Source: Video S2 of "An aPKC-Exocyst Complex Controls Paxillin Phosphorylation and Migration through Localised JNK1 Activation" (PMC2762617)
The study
The authors scratch confluent monolayers of NRK cells (normal rat kidney, NRK-49F) so that cells migrate into the wound, and use siRNA and inhibitors to test what the two aPKC isoforms (PKCζ and PKCι) and other proteins do in that migration.

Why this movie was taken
It is the knock-down half of a pair. Cells were transfected with siRNA against PKCζ/ι (20 nM) and with GFP-paxillin, and the monolayer was wounded 60 h after the siRNA and 48 h after the GFP-paxillin transfection. The companion Video S1 shows cells given control siRNA against luciferase. Paxillin is a protein of focal adhesions, the assemblies that attach the cell to its matrix; the white signal is GFP-paxillin. Single greyscale panel, TIRF microscopy (only the layer close to the coverslip is lit), one image per minute for 1 h. No clock or scale bar is visible in the frames supplied, and the direction of the wound is not marked.

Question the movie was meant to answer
How do paxillin-labelled structures behave over time in a cell depleted of aPKC after wounding?

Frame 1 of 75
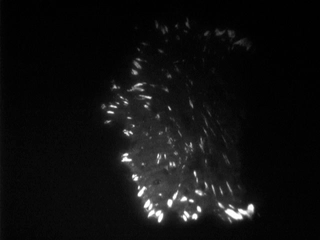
The system is one NRK cell gripping its substrate through focal adhesions. In each adhesion, integrins bind matrix outside the cell, while paxillin and its partners (FAK, Src, vinculin) form a plaque inside that couples to actin. In migrating cells generally, small adhesions form beneath a protruding edge, and some enlarge as actomyosin pulls on them. They must then disassemble so the cell body can advance and the rear can release. The experiment asks how this cycle runs after siRNA against both aPKC isoforms; one frame cannot reveal adhesion lifetimes.

The cell is well spread and strongly anchored. GFP-paxillin fills thick, elongated plaques along one end, several of them clustered at projecting parts of the margin, with concave, adhesion-poor edge between some clusters. This suggests that contractile tension is concentrated on these anchor points. Smaller plaques line the long flank, many oriented inward, and thin, roughly parallel streaks beneath the cell body probably mark adhesions along stress fibres, though actin is unlabelled. The opposite end carries fainter plaques, which may hold less paxillin or simply receive weaker TIRF illumination. The large plaques look mature, but control cells can have these too, and without a marked wound direction neither end can be called front or rear.

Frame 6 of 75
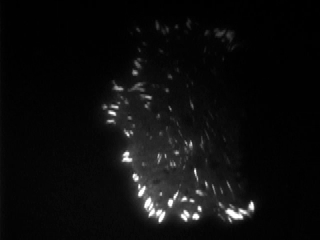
Over these roughly four minutes, the cell remodels a few adhesions but keeps its main anchors. The thick plaques around the strongly labelled end stay in place with little change in shape. In U2OS and MDCK cells, about 60% of the paxillin in an adhesion exchanges within some six minutes while about 40% stays bound for over half an hour (PMC6639384), so a stable plaque probably combines a lasting scaffold with molecules that come and go.

Turnover is not blocked everywhere. On the projecting flank, a small adhesion lengthens inward into a bar, as expected if actomyosin tension recruits more paxillin, and a neighbour below it strengthens while small plaques just behind them fade. At the opposite end, the outermost fan-shaped plaque shrinks to faint streaks, suggesting that this corner is losing its grip or slipping inward. Several plaques set back from the edge also weaken, but bleaching or a slight TIRF or focus change could contribute. Five minutes is too short to call the persistent adhesions abnormally long-lived.

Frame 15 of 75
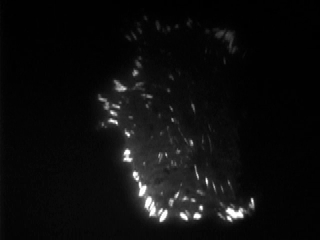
The cell is still protruding and building new adhesions on one flank and at the adjoining corner, while it begins to give up the outermost grip at the far corner of its strongly labelled end. Over roughly seven minutes, small paxillin plaques appear outside the earlier outermost ones on the flank projection, and the plaque at its shoulder thickens. New short plaques also form beyond the neighbouring corner. Actin-driven protrusion probably seeds these contacts and tension then enlarges some, so aPKC siRNA has not abolished adhesion assembly here, although residual kinase is possible.

Disassembly also continues. At the far corner, the thick outermost plaque narrows and the contact joining it to the main cluster fades, so even a heavy anchor can lose its edge. Plaques behind the projection weaken, and several inner plaques near the strongly labelled end fade while a neighbouring streak beneath the body brightens, a contrast that argues against bleaching alone. The other rim plaques hold their places, but many look saturated and could hide a modest loss.

The fan-shaped corner plaques now extend along the side, so my earlier suggestion of lost grip there looks more like local remodelling.

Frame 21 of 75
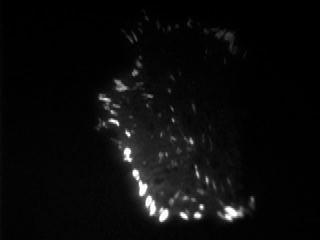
The cell keeps seeding adhesions along its active flank while it loses paxillin from older contacts inside, and from the edge of its far corner. Over roughly four minutes, faint new plaques appear just below the flank projection, outside the formerly bare, concave edge, so protrusion is probably spreading along this side. On the projection, the outermost plaque lengthens inward into a bar and the lowest one extends, while the small plaques between them dim. This fits new contacts maturing as load shifts onto them. Plaques at the neighbouring corner also become longer and thinner, as if drawn out along pulling actin bundles.

At the far corner of the strongly labelled end, the link to the outermost plaque disappears and that plaque dims, leaving it isolated from the main cluster. Small plaques on the inner side of the cluster strengthen, so grip there is shifting inward, probably as the corner retracts. Inner plaques behind the rim and several streaks also fade where they lie, which suggests disassembly rather than sliding. Focus softens at this end and explains part of the dimming, but a few unsaturated streaks nearby hold their signal, which favours selective turnover. The other rim anchors stay put.

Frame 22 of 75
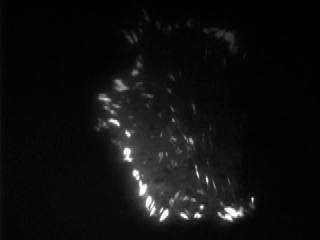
The cell keeps essentially the same grip over this roughly one-minute step: the rim anchors, the flank plaques and the streaks beneath the body all stay in place, and I see no clear new adhesion or loss. The strongly labelled end and the streaks beneath the body sharpen while the projection and the weakly labelled end soften, which points to a shift or tilt of the focal plane rather than simultaneous remodelling.

The sharper view at the strongly labelled end shows how the anchors are built. Near its corner, a plaque that looked solid now separates into narrow, parallel bars, and a neighbouring plaque has a slim companion beside it. Some large anchors are therefore probably groups of closely packed adhesions, perhaps each pulled by its own actin bundle, rather than single overgrown plaques.

The faint plaques below the flank projection look weaker, but they lie where focus has softened and one frame cannot show whether they are failing. Because focus alone can narrow a plaque, the thinning I reported at the neighbouring corner is less secure evidence of pulling, although those plaques keep their greater length.

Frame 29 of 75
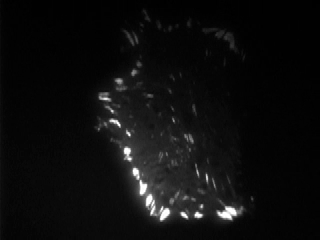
The cell reinforces one corner of its strongly labelled end while giving up a small contact beside it. Over roughly five to six minutes, the outermost small plaque there keeps its paxillin at first, then loses most of it within a couple of minutes, as the plaques just inward thicken and merge. Losing one contact while its neighbours hold or grow suggests local disassembly, with load perhaps passing to the larger anchors, though a slight lift of this margin out of the TIRF layer could look similar.

On the flank projection, two small plaques become one continuous inward bar, probably by growing along a shared line of actin tension, while the shoulder plaque thins into separate upper and lower parts. A compact inner plaque behind the rim also fades in place.

The other rim anchors have barely moved, so small contacts still turn over around persistent large ones. The faint plaques below the projection remain, so their earlier weakening was not failure.

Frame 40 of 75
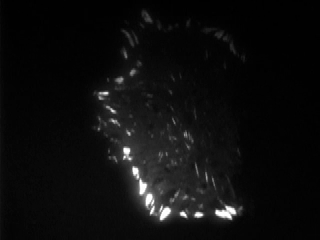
The cell extends its adhesive margin along the active flank while most of its heavy anchors stay in place. Over roughly eight minutes, a cluster of small paxillin plaques forms outside the uppermost large anchor on that side, faint at first and clear by the end. Protrusion is therefore probably still spreading from the flank projection toward the strongly labelled end. In the concave edge on the projection's other side, a new plaque appears midway through the interval, then brightens and lengthens, and the corner plaque beyond it thickens, as expected if young contacts mature under tension.

Behind the new contacts, the curved plaque on the projection dims and breaks up, and a compact inner plaque fades. At the far corner of the strongly labelled end, the main cluster gains paxillin on its inner side while its outer fringe dims, so that grip keeps shifting inward. The large anchor beside the new cluster barely changes. It now sits slightly inside the adhesive front, so the coming frames can test whether it disassembles or persists there. Its persistence so far could reflect aPKC loss, but also sustained load or too little time, and only control cells could separate these.

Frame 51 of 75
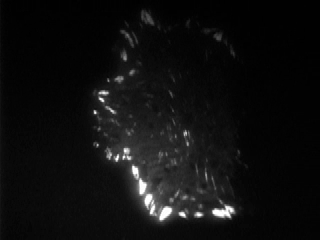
The cell is now starting to dismantle one of its large anchors where new adhesions have formed ahead of it. Over roughly eight minutes, the uppermost anchor on the active flank loses paxillin in place, dimming from a solid block to a patchy one with two short feet, while the young cluster just outside it brightens and thickens. Load has probably passed to the new contacts, letting the old plaque disassemble, though tension is not measured here.

The next anchors along the edge, with no new adhesions outside them, remain bright, but they look saturated and could hide some loss. Better evidence comes from unsaturated inner plaques behind the rim, which hold their signal and so argue against bleaching or focus as the main cause. Protrusion ahead of an anchor may therefore hasten its release. Large anchors can disassemble in this siRNA-treated cell, but slowly, and only control cells could show whether this is abnormally slow.

Further along the flank, two compact plaques appear at the outermost margin about midway and brighten, while an inner plaque fades behind them. The far-corner cluster of the strongly labelled end keeps losing its outer fringe as its inner side fills in. The outermost contacts at the far corner of the weakly labelled end also fade, possibly through local release, and faint contacts appear on the opposite flank.

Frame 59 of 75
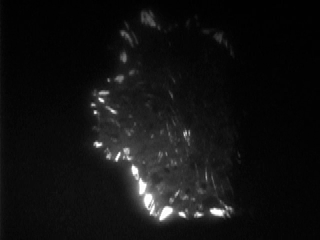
The cell now partly dismantles a second heavy anchor, this time with no new adhesion ahead of it. Over roughly six minutes, the outer part of the large cluster at the far corner of the strongly labelled end loses paxillin, leaving faint streaks, while its inner block stays bright and extends slightly inward. This speeds up the inward shift already under way there: the outer side is lost as the inner side grows, as expected if actomyosin tension pulls this corner inward, though local lift from the TIRF layer could contribute. Protrusion ahead is therefore not required for a large anchor to go.

The uppermost anchor on the active flank keeps dimming in place. Beside it, one of the young contacts becomes a compact bar as others dim, so maturation is selective. A new plaque appears late at the outer margin of the projection, and another young contact farther along thickens steadily. The remaining large anchors mostly hold, keeping turnover strongly uneven.

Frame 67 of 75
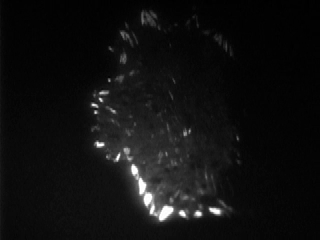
The cell is now seeding adhesions at margins that had been quiet, so protrusive activity is probably no longer confined to the active flank. Over roughly six minutes, a small plaque appears outside the concave edge between the flank projection and the weakly labelled end, then brightens. On the opposite flank, two faint contacts persist and another appears late. Contacts on several sides suggest weakly focused protrusion, which could reflect aPKC loss, but one cell cannot show that.

On the projection, an outermost dot lengthens inward into a bar while the two bars behind it dim, repeating the outward handover of grip. The uppermost large anchor fades to a dim remnant, and most of the young cluster outside it fades too, leaving one strong bar, so the handover there settles on few contacts. The far-corner cluster of the strongly labelled end keeps shrinking from its outer side, which supports continued release there. The other large anchors hold.

Streaks beneath the body also fade, but many dim in a single step as fine bars between the anchors blur and the weakly labelled end sharpens, so a focus change may explain much of that loss.

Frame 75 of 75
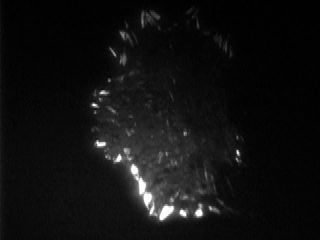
The cell is now finishing the dismantling of its far-corner anchor while strengthening new grips elsewhere. Over roughly six minutes, the remaining block of that cluster loses paxillin, dimming first to a patchy bar and then to a faint remnant. The block barely moves now and faint streaks beside it persist, so after its long inward shift the anchor finally disassembles in place. The adjacent rim plaque thickens, perhaps taking up load.

The new contact in the concave edge lengthens from a dot into a slim bar, and one on the opposite flank brightens strongly, so both are maturing. Fresh streaks also extend at the margin of the weakly labelled end, while an inner bar on the projection fades.

Across the movie, adhesion assembly and disassembly both continue after aPKC siRNA, yet several rim anchors persist from start to finish and even thicken. In the companion cell given control siRNA, plaques are replaced sooner and the flank advances much farther. The pair therefore fits slowed adhesion turnover, but one cell of each kind cannot prove that aPKC loss causes it.

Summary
An NRK cell grips its matrix through integrin adhesions. Paxillin joins their inner plaques as they assemble and leaves as they dismantle; actomyosin tension probably enlarges some of them. From the start, this cell held on through heavy rim anchors at one end while seeding small contacts along one flank.

By about 15 min (frame 21), new contacts had formed on and below the flank projection as older inner ones faded, and the far corner of the strongly labelled end was already losing its outermost plaque. By about 29 min (frame 40), a young cluster had formed outside the uppermost anchor on the flank. That anchor was patchy by about 37 min (frame 51) and a dim remnant by about 49 min (frame 67). The far-corner cluster lost its outer side and gained on its inner side for most of the movie, shrank quickly from about 37–43 min (frames 51–59) and was nearly gone by 55 min. Meanwhile contacts strengthened on the opposite flank and in the concave edge. Several other rim anchors lasted throughout and thickened. Times count the 56 distinct images in the file at the stated one per minute; the other frames are repeats.

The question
In this siRNA-treated cell, small peripheral adhesions kept forming and some matured (frames 21, 40, 59 and 75), while many inner ones faded. Several rim anchors persisted for the full 55 min, creeping by less than about their own width. Two large anchors did disassemble, each over many minutes (frames 40–67 and 1–75), so dismantling was slow and uneven rather than blocked.

The companion control cell remodels faster. When equal plaque areas are compared, about 45–50% of the plaque-covered area is still covered 20 min later in the siRNA cell, against about 30% in the control. The control cell's adhesive front advances by nearly half the width of its starting adhesive footprint while a long trailing extension lets go; here the front advances by only about a tenth. The contrast does not extend to the brightest plaques, which also last more than 30 min at one corner of the control cell, and adhesions in U2OS cells lasted 55 min on average (PMC6639384). The pair fits slowed adhesion turnover after aPKC loss, but one cell of each kind, with different brightness and focus shifts, cannot prove it. That needs many cells, measured lifetimes and confirmation of knock-down.

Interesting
1. Handover of grip. One large anchor dissolved as new contacts strengthened outside it, so load transfer may trigger release. I am confident of the sequence, but not of the cause, because the far-corner anchor dissolved without new contacts ahead. Traction-force microscopy with paxillin imaging would test whether force falls first.

2. Composite anchors that creep. Some blocks resolve into parallel bars (frames 22 and 29), and by the end the rim carries fewer, broader blocks. At both corners of the strongly labelled end the plaques shift toward the middle of that end, while inner plaques stay still, so stage drift is not the cause. In other cells, raised local traction precedes inward sliding and rapid disassembly of adhesions (PMC11217342); here tension is a guess. I am confident of the shift, but not whether plaques slide or rebuild on their inner side. Super-resolution imaging of photoconverted integrin with actin would test it.

3. Contacts on several sides. Late adhesions strengthen on both flanks and at the weakly labelled end (frame 75), and the cell advances little, whereas the control cell concentrates new contacts on its advancing flank. Protrusion may be poorly polarised. Confidence is low because the wound direction is unmarked. Tracking whole cells with a marked wound, in control, knock-down and siRNA-resistant aPKC rescue cells, would test this.

